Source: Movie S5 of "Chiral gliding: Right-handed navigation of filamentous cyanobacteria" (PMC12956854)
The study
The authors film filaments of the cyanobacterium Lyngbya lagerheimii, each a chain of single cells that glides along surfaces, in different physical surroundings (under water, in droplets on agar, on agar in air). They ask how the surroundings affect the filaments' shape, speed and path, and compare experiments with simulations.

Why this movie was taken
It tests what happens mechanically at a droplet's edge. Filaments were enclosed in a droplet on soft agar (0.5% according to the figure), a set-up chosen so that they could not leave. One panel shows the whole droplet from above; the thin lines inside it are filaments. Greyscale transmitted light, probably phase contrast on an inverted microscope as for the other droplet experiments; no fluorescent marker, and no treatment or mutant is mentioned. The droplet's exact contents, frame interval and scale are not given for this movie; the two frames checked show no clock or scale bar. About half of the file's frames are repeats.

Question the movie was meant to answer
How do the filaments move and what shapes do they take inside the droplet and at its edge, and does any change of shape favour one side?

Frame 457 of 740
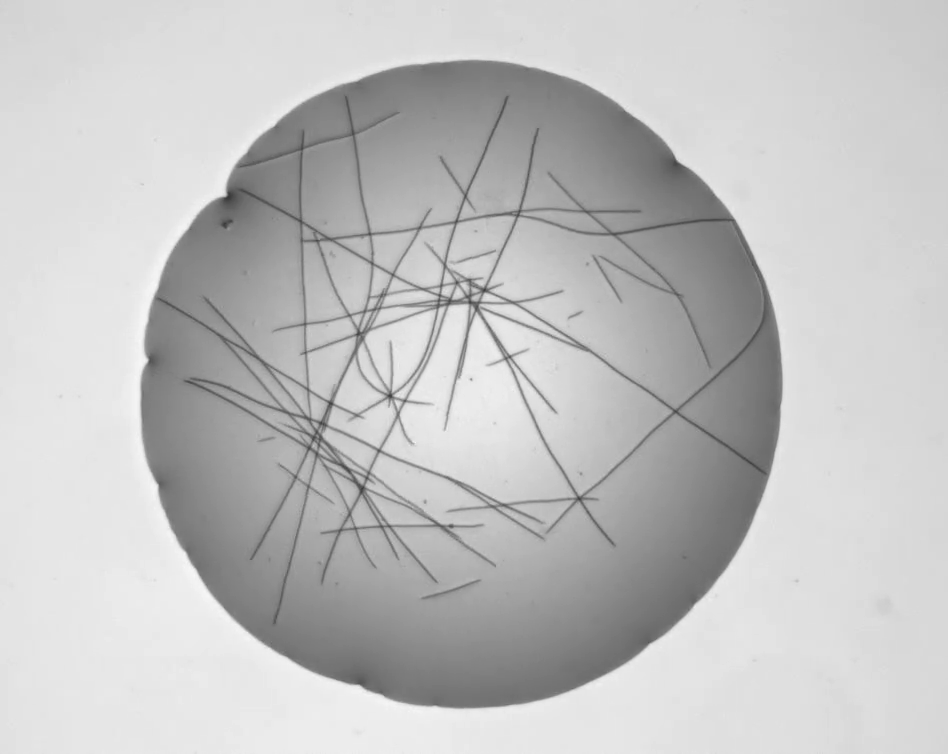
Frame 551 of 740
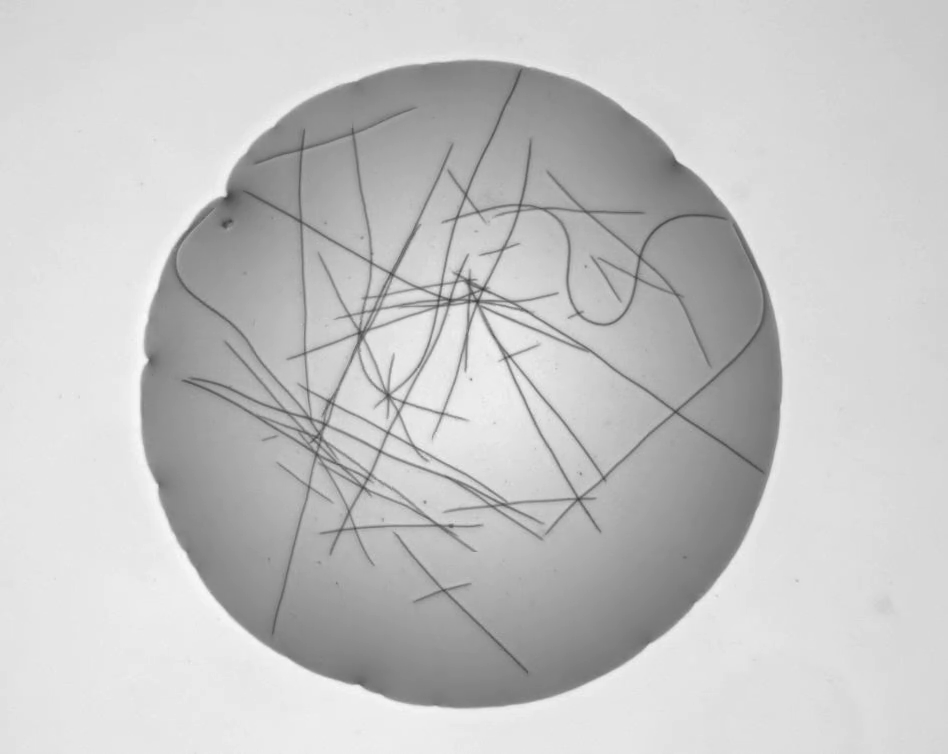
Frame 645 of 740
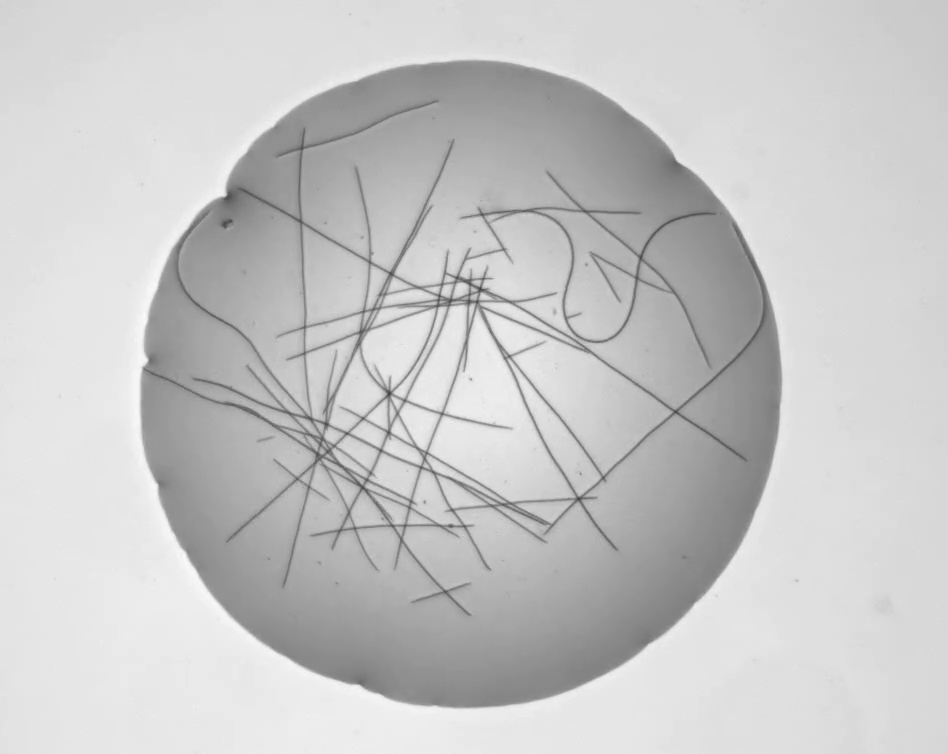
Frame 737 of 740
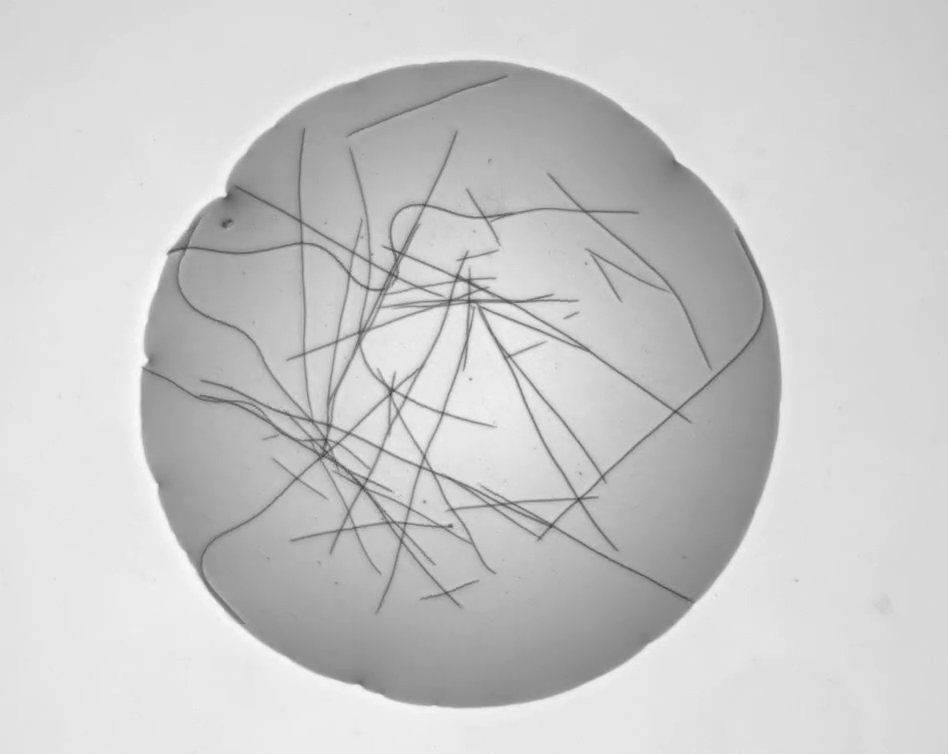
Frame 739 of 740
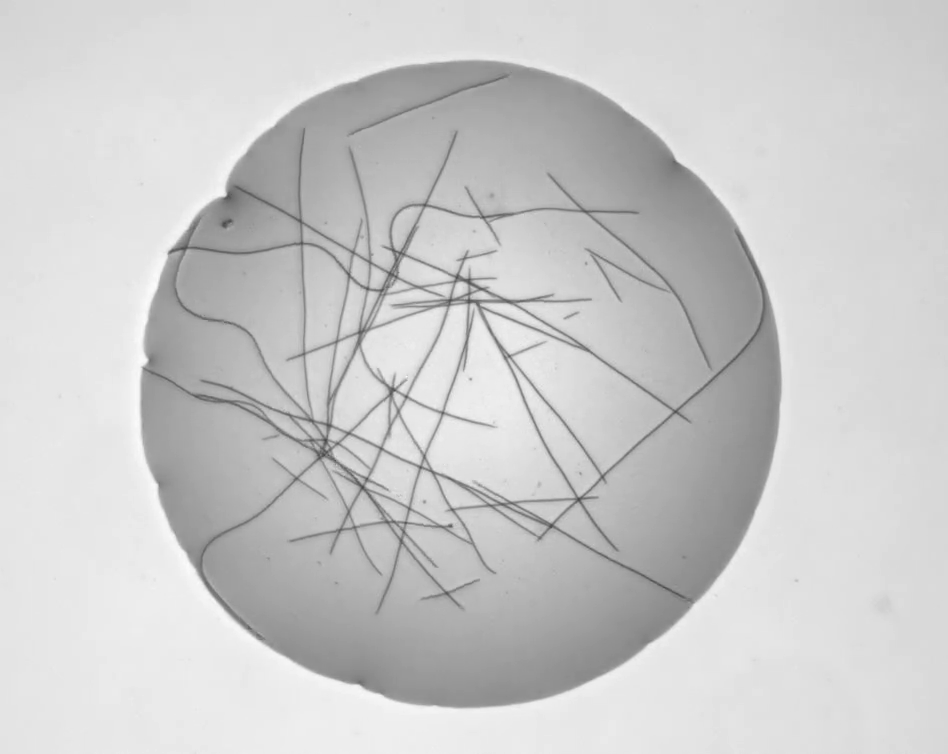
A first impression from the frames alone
A buckle stays fixed in space while the filament drains out along it. The frames show the large S swelling behind a blocked tip by about frame 507. It keeps its place after the tip leaves the rim (frames 645-675), then shortens from its free end as the chain slides out along the same curve (frames 696-717). A free elastic rod released at its tip should relax along its whole length. Inference: the slime trail or the agar surface may act as a curved tube that the chain follows, so the substrate stores the buckle's shape. Quick relaxation of other edge bends (frames 187-205) suggests that time spent bent may matter.

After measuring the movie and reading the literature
A buckled gliding bacterium mostly retraces its bend
In one event, a long gliding cyanobacterium that buckled at a droplet's edge kept its loop almost still for a while after its tip came free, then slid out roughly along the same bend, but the loop also slipped sideways and the tail partly straightened, and two other loops in the same movie slackened, so this is at most a loose hold.

A long Lyngbya filament jams against the right rim of its droplet and folds into a deep loop. The first reader proposed that the loop stays fixed in space while the filament drains out along it, perhaps because slime or agar acts as a curved tube.

What could not be tested comes first: slime is unlabelled, the droplet's contents, scale and frame interval are not given, and the movie ends about 20 frames after the path empties. The cause is therefore inferred.

The event itself is partly as described. The loop is not fixed while bent: its apex drifts 26 px between frames 507 and 621, and the tip leaves the rim well before 645. From 645 to 667, with both ends free, the centreline stays within 1-2 px. Withdrawal at 667-681 is mainly lengthwise, roughly 80-110 px, but the loop also shrinks inward by 11-13 px. The tail lingers near a crossing filament; then the hook opens and partly straightens, a median 3-6 px off its recent path.

Only 1 of 3 moving buckles examined in this movie showed such a hold. Another slackened and re-formed before leaving; a third shrank and regrew within about 12 frames. Holding is not a rule.

Cells pushing all along a chain make it follow its own path without a tube. A passive rod with the paper's stiffness and drag would open outward by 10 px in about 270 s; about 1 px was seen in roughly 4 min, a time inferred from gliding speed. That hints at extra resistance, but drag in related species spans two decades, so plain drag remains a serious rival. The later inward shift suggests active pull. Loose pinning or high drag fits best; a rigid tube does not.

The medium may matter: Methods describe 0.7% xanthan droplets. Debris moved with the loop at first, but overall correlation was absent.

None of three other movies showed a draining buckle. In one, S2, a filament followed a fixed ring inside its droplet, a weaker parallel.

Fig. 3 shows other buckles only to show both hands. The source paper reports preserved curvature during slime backtracking in air and assumes pinning. Sheath-guided return is described for Phormidium, tracks for Fluctiforma. What remains new is one measured buckle, in one filament, that held briefly and left roughly along its own bend inside a droplet.

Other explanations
Percentages overlap: B and C can contribute to the best explanation.

A. Rigid slime or agar tube storing the buckle: about 7%. For: the 645-667 hold; the S2 ring. Against: 11-13 px inward slip, late tail straightening, other loops slackening.

B. Viscous or yield-stress medium: about 25% as main contributor. Methods describe droplets of 0.7% xanthan gel, but S5's contents are not stated. For: persistence without a trail; a dot inside the loop moved about 3 px as the loop swept past, while two distant dots stayed steady where tracked. Against: step correlation of dot with apex r=0.14; overall level correlation -0.11; 0.96 only at 667-709, where the dot moved just 1 px.

C. Ordinary slow elastic relaxation with isotropic drag: about 30%. For: needs nothing new; drag is uncertain. Against: nominal numbers predict about ten times more motion, and outward.

D. Snagging on crossing filaments: likely contributes at 681-705. At 645-667 the tip was clear, but the loop itself crosses other filaments, so snagging there is not excluded.

E. Drift or repeated frames: excluded (filaments move).

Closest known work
NEAREST: PMC12956854 (source; opened): same species and movie; curvature kept while backtracking slime, in air. Left as new: one measured buckle inside the droplet that held, then drained roughly along itself.
PMC4284469 (Phormidium KS; passages read): a formed sheath guides the filament, which follows its trail without lateral sliding; on agar, no buckle release.
PMC12286601 (Fluctiforma; passages read): under agar, filaments mostly confined to tracks, some circular; tubular slime fixed relative to motion; buckles and plectonemes. No buckle draining along itself in the passages read.
PMC11178357 (Oscillatoria, Kamptonema; passages read): self-buckling at traps, nearly isotropic friction; simulated subcritical curvature stagnates then relaxes very slowly. Supports rival C.

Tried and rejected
First full-length tracker latched onto the rim and a crossing filament (wrong frames discarded; its 671-673 tail speed was used); replaced, with tail positions after 683 still discarded. Elastic coupling of debris to the loop looked promising, but step correlation was r=0.14 and level correlation -0.11. Other debris and outside dust could not be tracked reliably throughout. The reader's 'quick relaxation at 187-205' is a loop that slackens and re-forms, not a clean release, so dependence on time spent bent is untested. Whether another filament follows the empty track is untestable: about 20 frames remain.

